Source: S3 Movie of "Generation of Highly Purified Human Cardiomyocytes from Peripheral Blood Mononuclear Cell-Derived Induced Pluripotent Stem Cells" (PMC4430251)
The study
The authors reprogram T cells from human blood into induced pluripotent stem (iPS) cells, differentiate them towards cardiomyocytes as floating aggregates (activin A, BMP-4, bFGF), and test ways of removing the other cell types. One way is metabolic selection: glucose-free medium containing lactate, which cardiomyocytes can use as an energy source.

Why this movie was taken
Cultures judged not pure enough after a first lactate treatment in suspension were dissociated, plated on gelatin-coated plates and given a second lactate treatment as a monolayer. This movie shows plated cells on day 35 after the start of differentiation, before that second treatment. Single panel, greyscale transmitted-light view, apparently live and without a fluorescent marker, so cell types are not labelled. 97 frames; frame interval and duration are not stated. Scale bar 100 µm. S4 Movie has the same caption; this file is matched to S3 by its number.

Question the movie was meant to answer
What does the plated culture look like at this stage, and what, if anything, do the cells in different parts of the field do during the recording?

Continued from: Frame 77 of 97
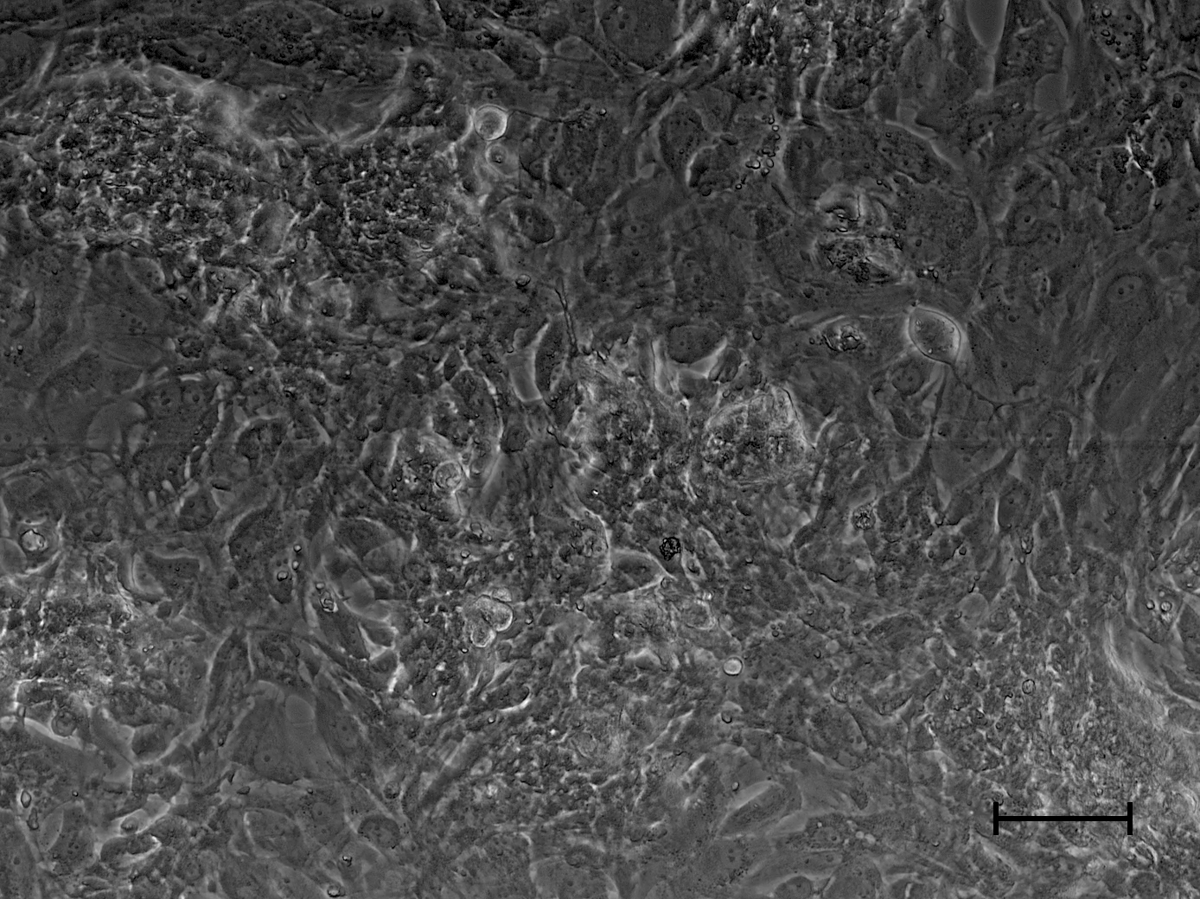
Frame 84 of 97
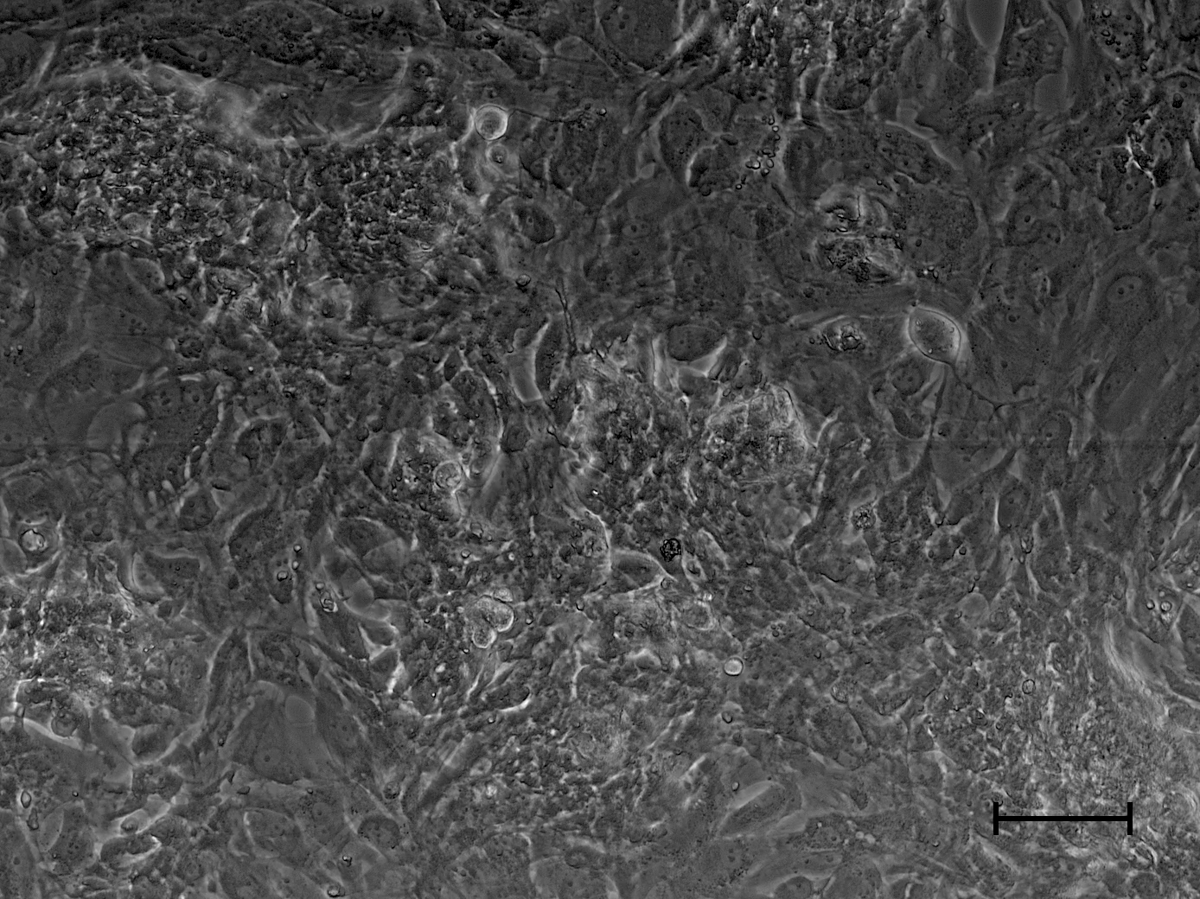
The beating cells finish their sixth relaxation over the first few frames, reaching rest by about frame 80 or 81, and then pause with no extra beat. During the pause, cytosolic calcium is presumably low while pacemaker currents carry the membrane back towards threshold.

In frame 84 the paired granular patches, the mound and the clump still hold their resting positions to within about 0.15 micrometres. A compact patch at the far side of the neighbouring flat cells may have begun to move, by about the same small amount, which only just exceeds its resting fluctuation. This could be the very start of the seventh twitch, but it cannot be told safely from noise. There is no sign that the paired patches move ahead of the mound. The bright-rimmed cell and the distant flat cells stay still.

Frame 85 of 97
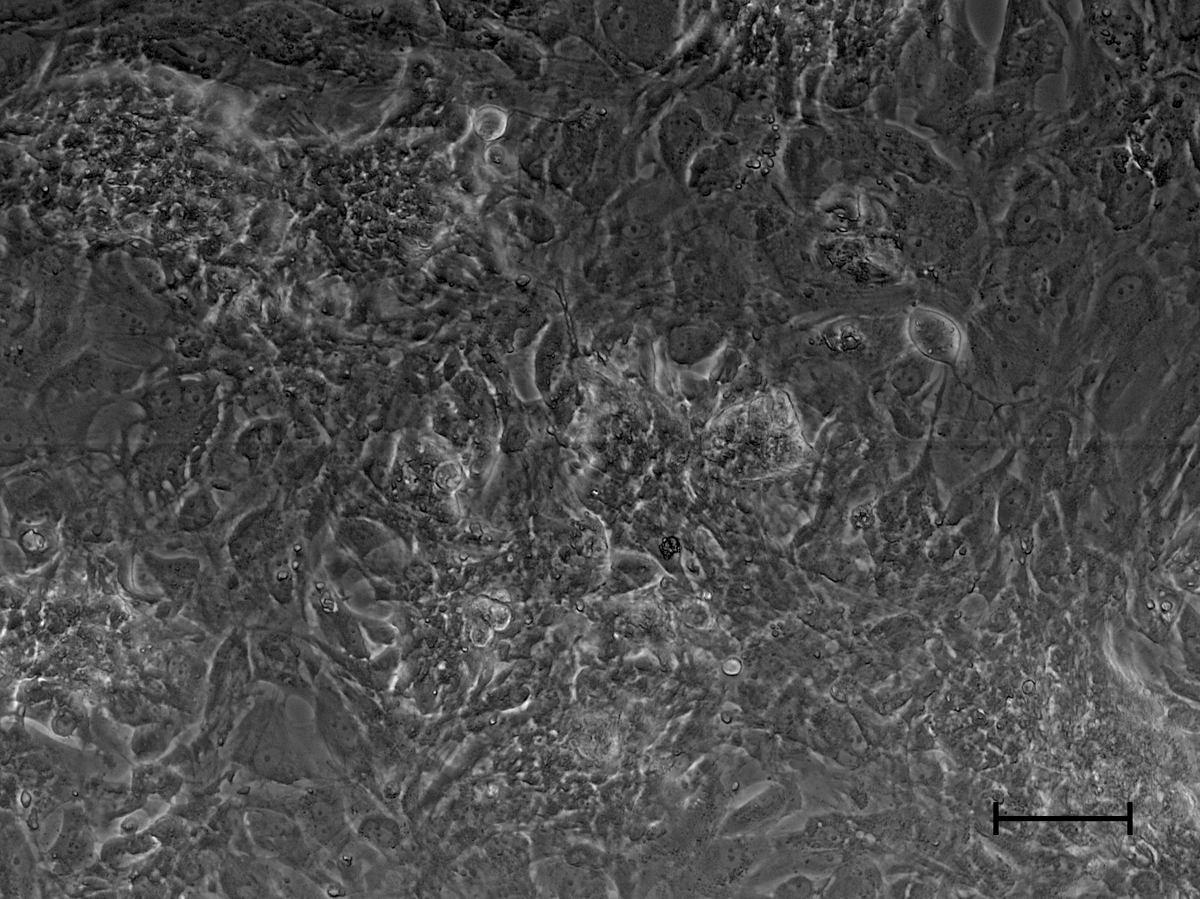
The beating cells fire their seventh twitch, inside the predicted window. They go from rest to a little over half of their full shortening by frame 85, so this frame catches the rise in progress. The seven onsets average about 13.7 frames apart, so the pacemaker remains steady.

The compact patches all move in this step, but not equally far along: the mound has made nearly three fifths of its movement, the patch beside the rounded cell about half, and its partner rather less. The same order appeared whenever earlier frames caught a rise, so the paired patches, especially the left one, probably follow the mound by a small fraction of a frame. That could reflect slightly later activation, slower shortening or a heavier load; the movie cannot say which.

The flat cell next to the rounded cell, with its nucleus, moves towards the patch, consistent with passive dragging. The bright-rimmed cell and distant flat cells stay still.

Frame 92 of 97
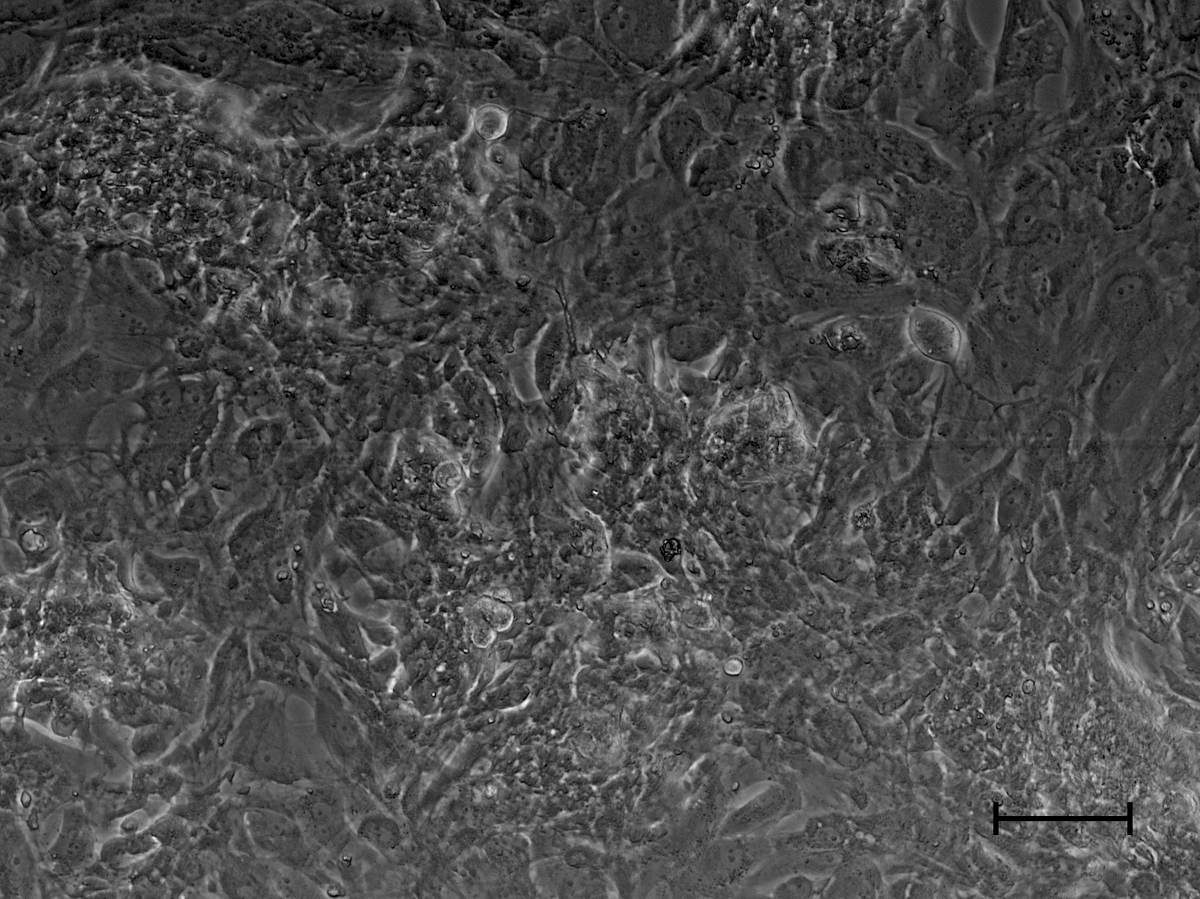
The beating cells complete their seventh shortening around frames 86 and 87 and return almost to rest by frame 92. About two thirds of the displacement remains in frame 89, two fifths in frame 90 and under a tenth in frame 92; a frame is probably missing just before frame 92. This matches the earlier beats, so across the recording the cardiomyocyte-like cells probably clear calcium and release their crossbridges at a steady pace, with no visible sign of fatigue or calcium overload.

The patch beside the rounded cell again relaxes ahead of the mound's upper cells, which have about three quarters of their displacement left in frame 89. The deeper granular contour flattens. The rounded cell and the flat cell next to it move back, again as expected of passively stretched neighbours.

The bright-rimmed cell and distant flat cells remain still. An eighth onset would fall around frame 98 or 99, just beyond the end of the recording.

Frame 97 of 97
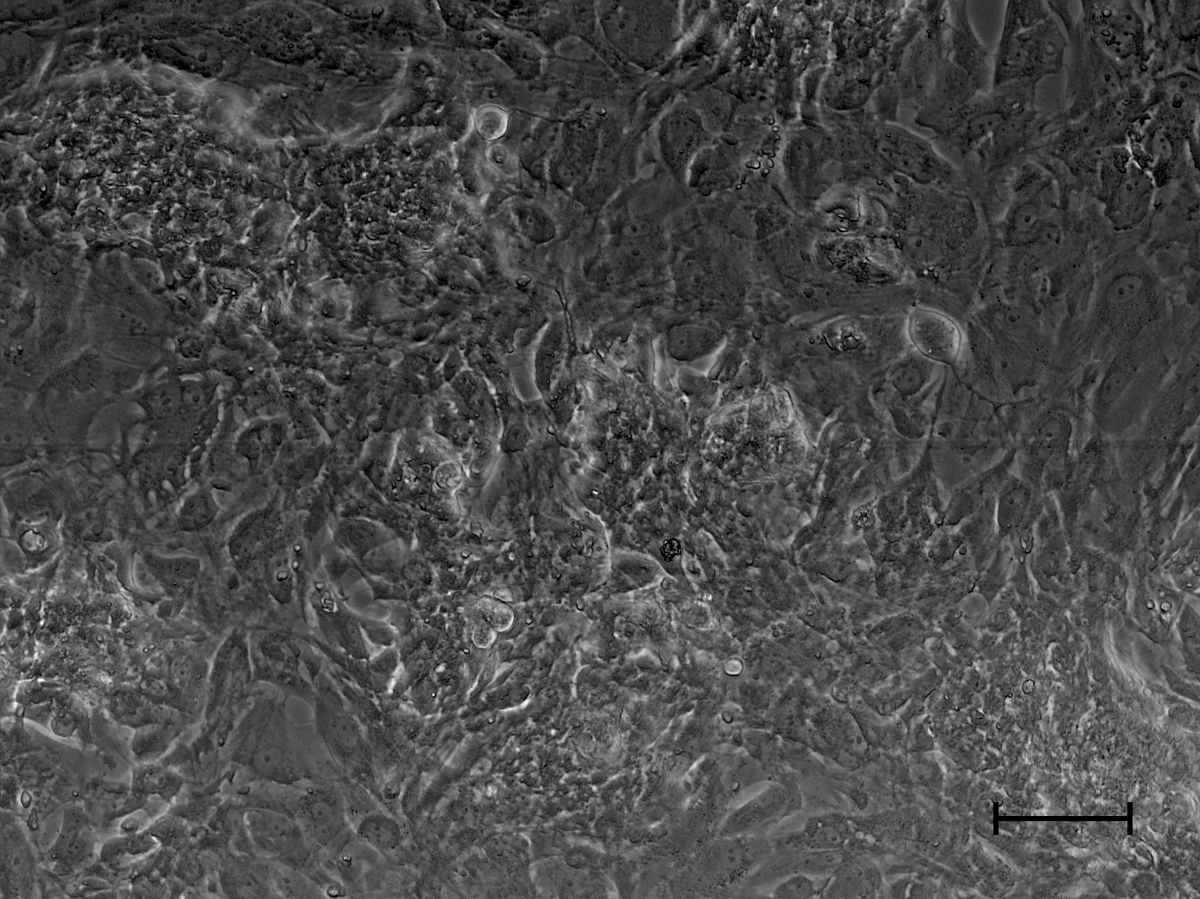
The beating cells settle the last few per cent of their movement and stay at rest to the end of the recording, with no eighth contraction and no extra beat. This fits the rhythm, since the next beat was due just after the last frame; cytosolic calcium is presumably low while pacemaker currents carry the membrane back towards threshold.

Over seven regular, fully recovering twitches, the compact granular regions behaved like cardiomyocytes, probably coupled into one network of at least eight contracting patches. The paired patches tended to follow the mound slightly, but what this means remains open. Flat cells bordering the patches were dragged and stretched, while the bright-rimmed cell and distant flat cells never visibly shortened, so they may be the non-muscle cells that the second lactate treatment is meant to remove. Quiescent cardiomyocytes could look the same, however, so movement alone cannot measure purity.

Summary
This iPS-derived layer contains contractile cells, probably cardiomyocytes, beside cells that show no contraction of their own. In cardiomyocytes generally, pacemaker depolarisation triggers an action potential, calcium release lets myosin shorten the sarcomeres, and calcium removal allows relaxation; gap junctions can spread the excitation. The movie shows only the mechanical output.

At least eight compact patches, including the central mound, the paired granular patches, the deeper granular layer, the area beside the two-lobed clump and several at the margins, shortened together seven times. Shortening was well developed by about frames 3, 17, 31, 44, 58, 72 and 85; the mean cycle was about 13.7 frames. Cells moved up to about 5 micrometres, and patches shrank by roughly 7 to 10% in area. Shortening took one to three frames, full shortening lasted one or two, and release took five or more; the layer was truly still for only about four frames per cycle. About one frame in seven is probably missing from the file, which makes some steps look more abrupt. Peak size hardly changed and every completed beat recovered fully, which argues against contracture or visible fatigue. Cells bordering the patches were dragged or stretched; about a third of the field moved less than half a micrometre. The culture ended at rest, just before an eighth beat was due. Without a frame interval, beat rate and contraction speed cannot be given.

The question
The movie answers the question partly. It clearly shows a nearly confluent, uneven culture in which many compact granular regions beat regularly while distant flat cells and the bright-rimmed cell do not. Frames 5 and 46 show full shortening; frames 1, 43 and 97 show rest. The onset appears between frames 43 and 44, and most of the relaxation between frames 47 and 50.

Beating makes cardiomyocytes the best identity for the contractile regions. The companion recording of the same stage (S4) shows the same arrangement, rhythmic compact strips among still, flatter cells. The still cells may be the non-cardiomyocytes targeted by the second lactate treatment, but quiescent or immature cardiomyocytes could look alike. The movie therefore cannot measure purity, and it does not show the treatment's effect.

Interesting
1. Patches up to about 750 micrometres apart began each beat within about one frame of each other. One electrically coupled network is likely (fairly confident), perhaps bridged by cardiomyocytes under or among flatter cells, or by non-muscle cells; fibroblasts can link cardiomyocyte networks in culture, with slower conduction [PMC3123623]. Mechanical communication has also been proposed [PMC8313529]. Fast calcium or voltage imaging, gap-junction blockade, connexin-43 staining and a cut between patches would test this; a myosin inhibitor such as blebbistatin would test mechanical triggering.

2. The paired patches, especially the left one, lagged the mound by a small fraction of a frame in every rise caught partway, and the mound's upper cells relaxed later than the patch beside the rounded cell in every beat. The differences are repeatable (confident), but they could reflect activation time, action potential duration, calcium handling or load (cause uncertain). Fast optical mapping of voltage and calcium with motion stopped would separate these.

3. The rounded cell and flat cells bordering the patches moved about 2 to 4 micrometres towards them and back, and the zones between patches widened by a few per cent as the patches shrank. Strain from beating probably reaches closely attached neighbours and fades with distance (moderate confidence). Traction-force mapping, with troponin and stromal-marker staining afterwards, would separate passive stretch from weak contraction.

